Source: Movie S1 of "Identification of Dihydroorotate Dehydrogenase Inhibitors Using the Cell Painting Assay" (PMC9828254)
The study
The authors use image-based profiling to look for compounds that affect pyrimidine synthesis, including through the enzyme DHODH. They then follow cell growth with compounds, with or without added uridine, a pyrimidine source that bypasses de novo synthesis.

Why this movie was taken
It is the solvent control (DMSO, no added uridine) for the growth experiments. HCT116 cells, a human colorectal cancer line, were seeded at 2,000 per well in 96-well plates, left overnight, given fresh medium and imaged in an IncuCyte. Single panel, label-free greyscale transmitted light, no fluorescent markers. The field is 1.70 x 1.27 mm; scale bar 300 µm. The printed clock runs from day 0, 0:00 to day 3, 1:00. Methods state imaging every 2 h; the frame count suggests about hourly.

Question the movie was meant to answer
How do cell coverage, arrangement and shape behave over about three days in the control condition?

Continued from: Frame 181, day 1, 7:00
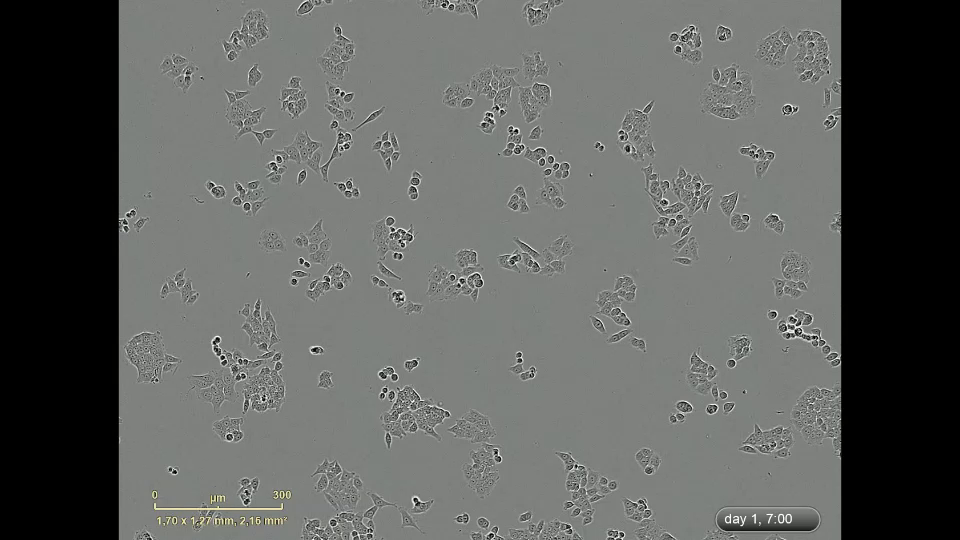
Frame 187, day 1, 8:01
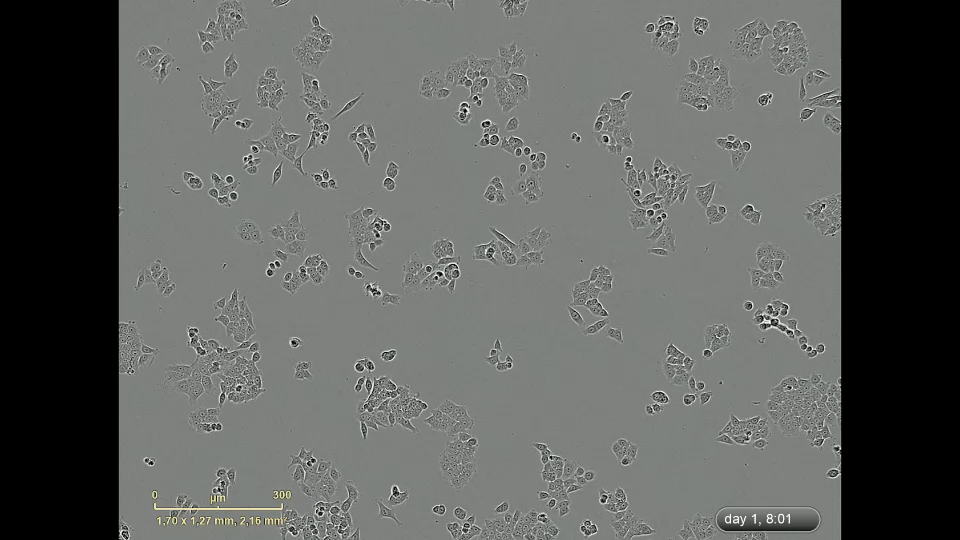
The HCT116 cells are completing one division cycle and starting another beside it. The left-hand daughters that were two small round bodies at 7:00 have already flattened together, supporting a viable division with adhesion rebuilt within about an hour. The spindle next to them is now replaced by two small bodies, fast enough for rounding and cytokinesis between frames.

The half-rounded island left of centre shows the same turnover. One large round cell on its upper edge gives way to two side-by-side bodies, probably daughters, while a dark pair at its lower edge spreads against the sheet. A spindle below elongates until it meets the island, so recruitment adds to division.

Just below it, a rounded body with lobed dark contents breaks into an irregular cluster of small refractile pieces. This is a good candidate for apoptosis, though a loosening knot of cells is possible; later respreading would argue against death. Some loss alongside division would not be surprising in a control.

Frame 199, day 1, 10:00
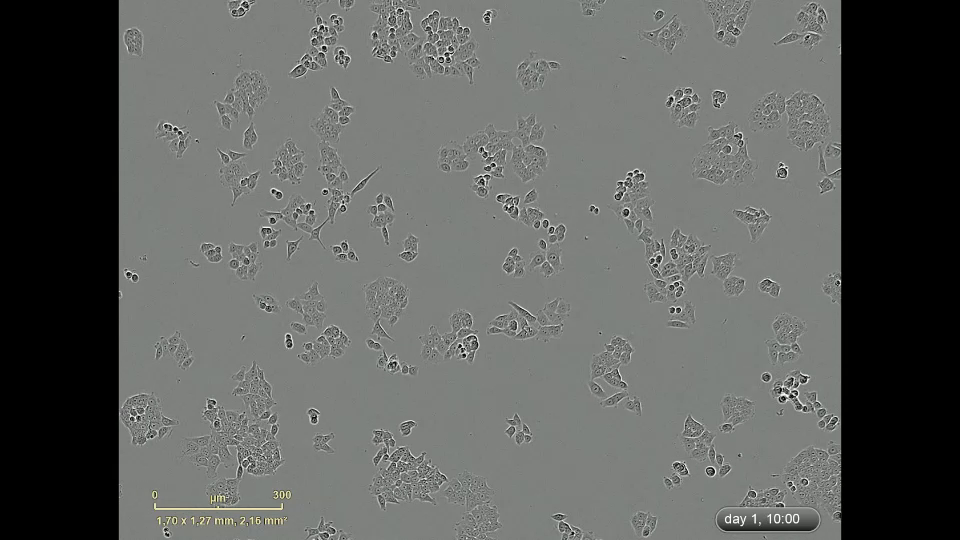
The HCT116 cells are folding rounded members back into sheets while new divisions start elsewhere. The half-rounded island left of centre shows this best: its rounded side is mostly flat by 9:00, and by 10:00 the whole group is one edge-to-edge sheet. Cells there, probably including recent daughters, are likely rebuilding integrin contacts and cadherin junctions.

Just below it, the cluster I proposed as apoptotic becomes separate plump bodies and then partly flattened cells, so a loosening knot now fits better than death.

The small flat group to that island's left acquires a touching round pair by 9:00, and another such pair appears by 10:00 beneath the long right-hand island, among cells still flat an hour before. Both fit mitosis between frames. Round bodies also appear within the branching left-hand island and at the long right-hand island's top, through division, retraction or both. The field shift again prevents a direct coverage comparison.

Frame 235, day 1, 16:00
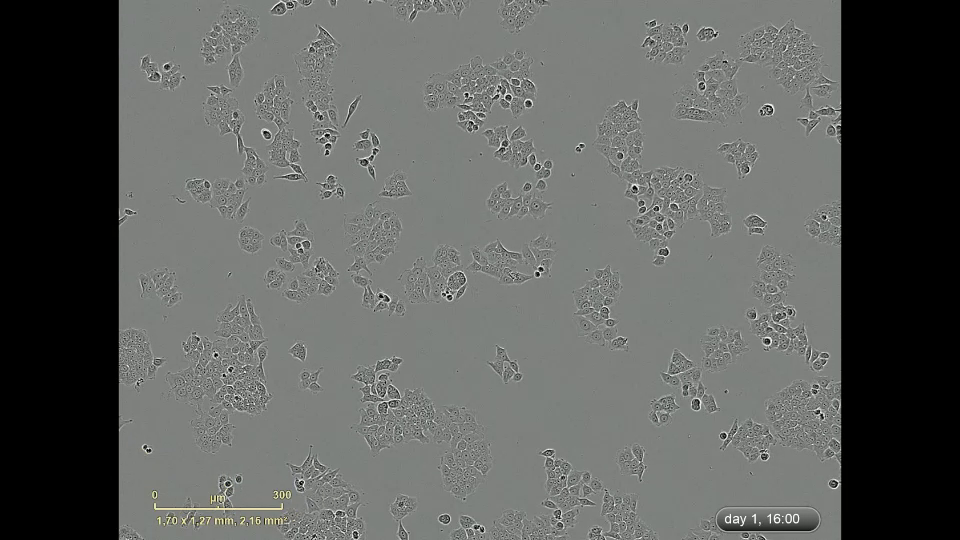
The HCT116 cells are shifting toward larger, flatter sheets, and this is the clearest island growth so far. The sheet left of centre, already flat at 10:00, covers distinctly more substrate by 16:00, so respreading of rounded members alone cannot explain it; division is probably contributing.

Islands also fuse. The rounded upper end of the long right-hand island flattens progressively, and its lower part closes the gap to its right-hand neighbour. At the left, the branching group joins the patch above it at about 15:00. Protruding edges probably meet and form cadherin contacts.

Rounding remains reversible: a small left-hand group is a knot of round bodies at 12:00 and a flat disc by 15:00. A nearby isolated pair looks like one round body from about 13:00, so two touching bodies alone do not prove completed division. New round cells appear in the upper-middle island by 16:00, through mitosis, retraction or both.

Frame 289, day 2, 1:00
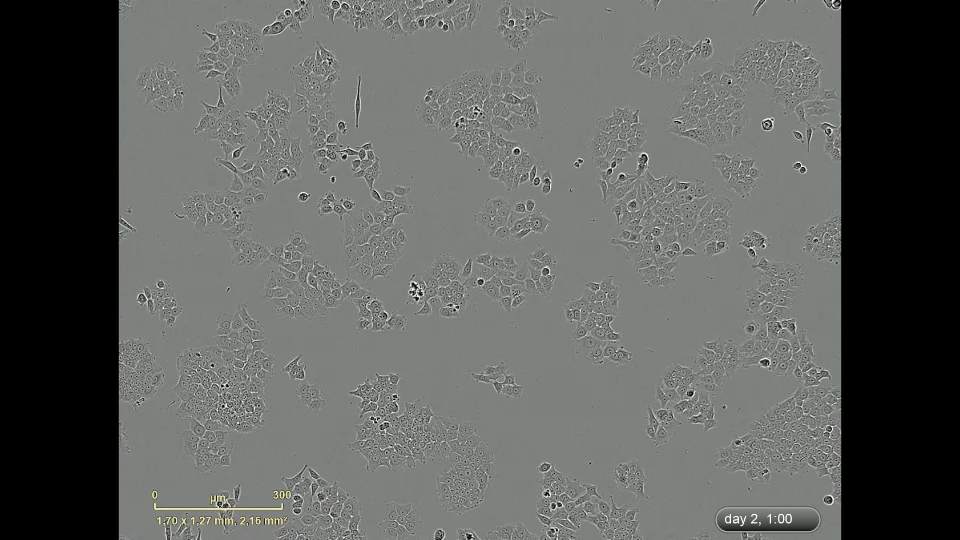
The HCT116 cells are now building area mainly by flattening, multiplying and fusing islands, with cell loss as a counterweight. The sheet left of centre meets the small triangular patch above it at about 19:00 and forms one continuous epithelium with it by 20:00. Two half-rounded groups to its lower left become a single flat sheet by 22:00. In the lower right, the large sheet and its neighbour also become continuous. Protruding margins probably meet and form cadherin junctions, while division supplies extra cells.

Many round cells in the upper-middle island flatten by 20:00, so much of that rounding was temporary, but small refractile pieces remain in its middle from 19:00 through the end of this stretch. A cluster of such pieces also appears by 22:00 at the edge of an island near the centre and is still fragmented three hours later. A free granular body that first shows in an open gap at the upper left at 19:00 becomes ragged by 1:00. Together these make apoptosis likely, though no marker reports it. The upper-right cell that rounded at about day 1, 4:00 is still round some 21 hours later, far too long for ordinary mitosis. Coverage grows by about a quarter despite these losses; that alone does not tell whether nucleotide supply is full.

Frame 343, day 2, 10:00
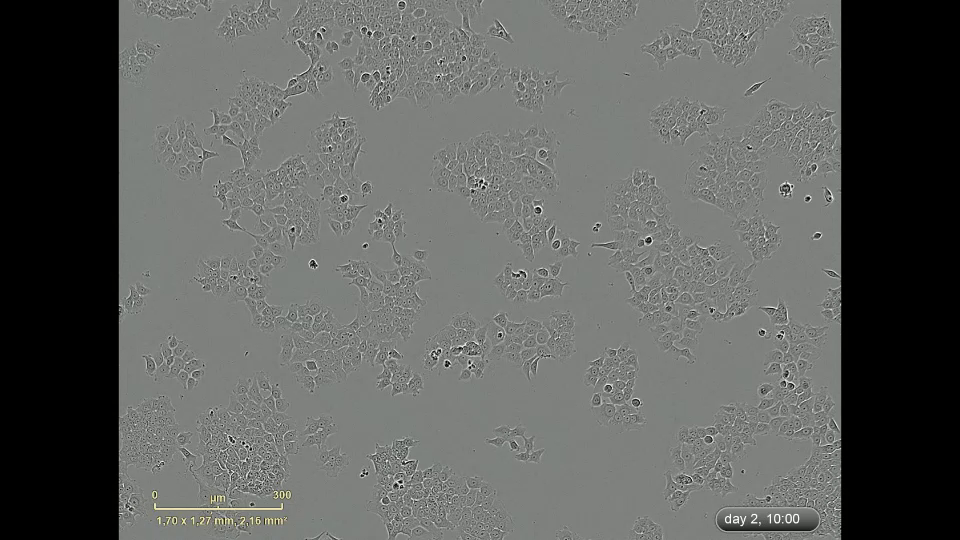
The HCT116 cells are filling gaps by recruiting outliers and fusing islands, but their expansion is slowing. Coverage gains only about a tenth in these nine hours, against about a quarter in the nine before. In the upper left, a lone spindle shortens by 4:00, stretches again at 5:00 and touches neighbouring groups by 7:00; by 10:00 a cell that is probably the same one lies along an island's edge. Such polarity changes fit a motile cell that cadherin contacts may then capture.

Joining has a cost in tension. A thin cellular bridge beside it narrows at 5:00 and is broken by 7:00; its left-hand cells fold into the island above, while its right-hand cells form a compact cluster, tethered below by a slender neck. A small group farther down merges with the central-left sheet by 10:00.

The upper-right round cell, unspread for about 30 hours, is now knobbly, favouring death or a failed cycle. The refractile cluster near the centre shrinks but keeps a fragmented remnant, and the free granular body in the upper-left gap becomes a dark, ragged clump, so apoptosis looks more likely. Wide gaps remain, so lack of space does not explain the slowing; fewer divisions, more losses or falling nucleotide supply could.

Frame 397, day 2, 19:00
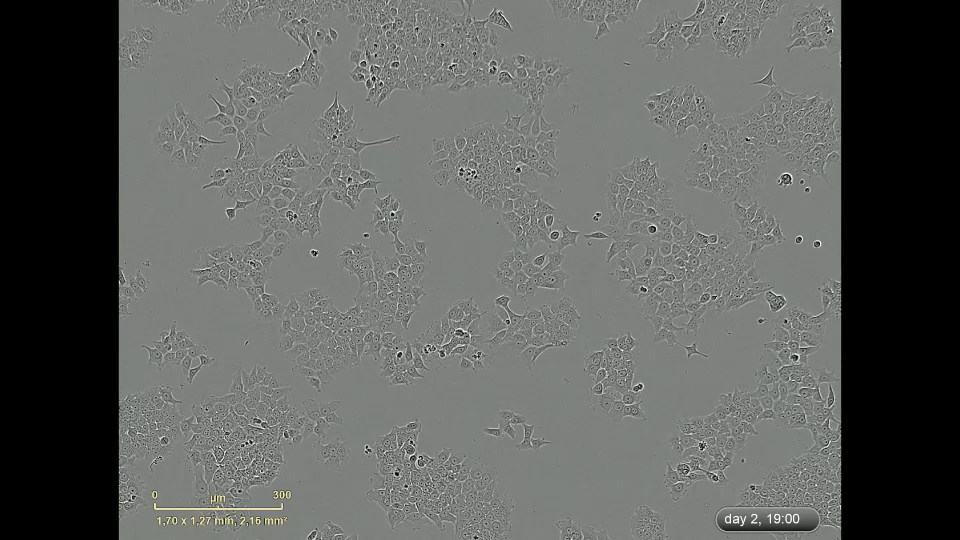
The HCT116 islands are joining into a network while total coverage barely grows, by under a tenth in nine hours. Between the central-left sheet and the mixed island to its right the gap closes, and the upper and central islands extend pointed cells toward each other until they nearly or just touch. Leading-edge actin protrusion probably makes first contact, and cadherin junctions would then hold it. The slender neck below the compact cluster survives all nine hours and seems thicker, so that junction withstood the tension.

Motility is visible at free edges. An upper-left island cell extends a long process from about 13:00 and keeps it to 19:00, implying stable anchorage. The upper-right spindle becomes three-pointed by 17:00, beside an island.

A large round cell in the upper-left island at 14:00 is flat or gone by 16:00, which fits mitosis, but daughters are not resolved. Two round bodies at the right stay unspread from about 13:00, and the knobbly upper-right cell has now been round for almost 40 hours. Refractile fragments in the central and upper-middle islands have not respread, which favours death. Open substrate remains, so slow growth here reflects the cells or their supplies rather than space.

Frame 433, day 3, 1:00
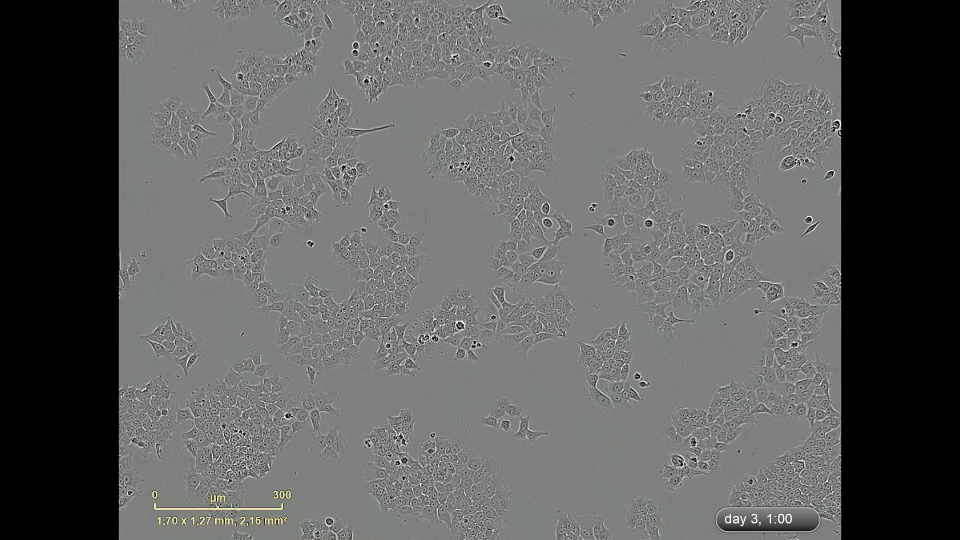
The HCT116 cells end the film as a network of islands covering about half the substrate, well short of confluence and almost no longer expanding: coverage gains only about 3% in six hours. Division has not stopped. At the lower edge of the central island, cells flat at 19:00 become two round bodies by 20:00 and about four by 21:00, then lie flat again within another hour or two, which fits mitotic rounding, cytokinesis and prompt re-adhesion.

Two loners appear to join islands: the three-pointed upper-right cell is no longer separate from its neighbour, and a spindle below the right-hand sheet is probably the pointed cell now on its margin.

One of the two round bodies at the right spreads into a spindle by 22:00, so it was alive despite hours of rounding. The upper-right cell, round since day 1, turns oval against an island, so it may be alive, or be dying at that edge. Some large round cells inside islands persist for all six hours, too long for ordinary mitosis, and the refractile fragments remain.

A plateau with ample free substrate does not fit a freely growing control. It would fit exhaustion of pyrimidine pools under DHODH inhibition, but nothing here measures nucleotides, and the treatment label and uridine comparison must decide.

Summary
HCT116 cells grow here as adhesive epithelial islands: integrin grip and actin protrusion probably set how flat each cell lies, cadherin contacts probably hold neighbours together, and division adds members. On day 0 single cells, pairs and small clusters round and respread repeatedly. Divisions start early: two joined spindles round and become two pairs of small bodies between 7:00 and 9:00, and a spindle round at day 1, 1:00 is two bodies at 2:00. No furrow is resolved. Covered area doubles about every 21 hours from 6:00 to day 1, 16:00, then slows. Through day 2 islands fuse, recruit loners and sometimes break under tension, while coverage levels off. Refractile fragments that never respread for more than a day make some death likely, though no marker reports it. The plateau leaves about half the substrate free, so crowding does not explain it. In companion films of the same set, three of five checked reach about 99% coverage and two stall like this one. Blocked DHODH arrests melanoma cells in S phase, and uridine rescues them [PMC5762515]; a similar shortage is a plausible cause here, but this movie does not measure it.

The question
The movie describes this well clearly, but it probably does not show the control. Coverage rises from roughly 7-10% at day 0, 0:00 to 12-16% at 16:00, 26-29% at day 1, 10:00, 41-45% at day 2, 1:00 and about 50-54% at day 3, 1:00; the ranges reflect where the cell edge is drawn. Of this gain, the last 15 hours add only about 4-5 percentage points. Arrangement shifts from scattered cells and clusters to islands (day 1, 2:00 and 10:00) and then to large fused sheets. Shape shifts from mixed round and spindle cells to mainly flat polygons, with some rounded cells persisting. Up to about day 1, 13:00 the fold rise in coverage matches that of two confluent companions; they then pull ahead. A stalled course like this is expected for brequinar or an active test compound without uridine. Two companion films were not checked, files may be out of order and each condition is one field, so the treatment remains an inference. Coverage is also not cell number, because cells flatten.

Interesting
1. Growth slows late, not at once: area expands normally for about a day and a half, then falls behind. Cells could be spending stored nucleotides and finishing one or two cycles before stalling in S phase. I am confident of the slowing, not the cause. Adding uridine at day 2, EdU labelling and measuring UTP and CTP would test it.

2. Large round cells persist inside islands, one for at least 18 hours, and an isolated spindle rounds at about day 1, 4:00 and stays round for more than 40 hours without dividing. They could be arrested, polyploid, dying or engulfed by neighbours (entosis). Persistence is secure; identity is a guess. An H2B reporter, membrane label and phospho-histone H3 staining would separate these.

3. Islands gain area by fusion and capture of loners, yet thin contacts fail: two upper-right islands touch at one corner on day 0, 21:00 and are apart again by day 1, 2:00, and a ribbon breaks beside rounding cells. Mitotic rounding may weaken narrow junctions; confidence is low, from few events. Imaging E-cadherin with a nuclear reporter at minute intervals, with and without cell-cycle arrest, would test whether breaks follow mitosis.

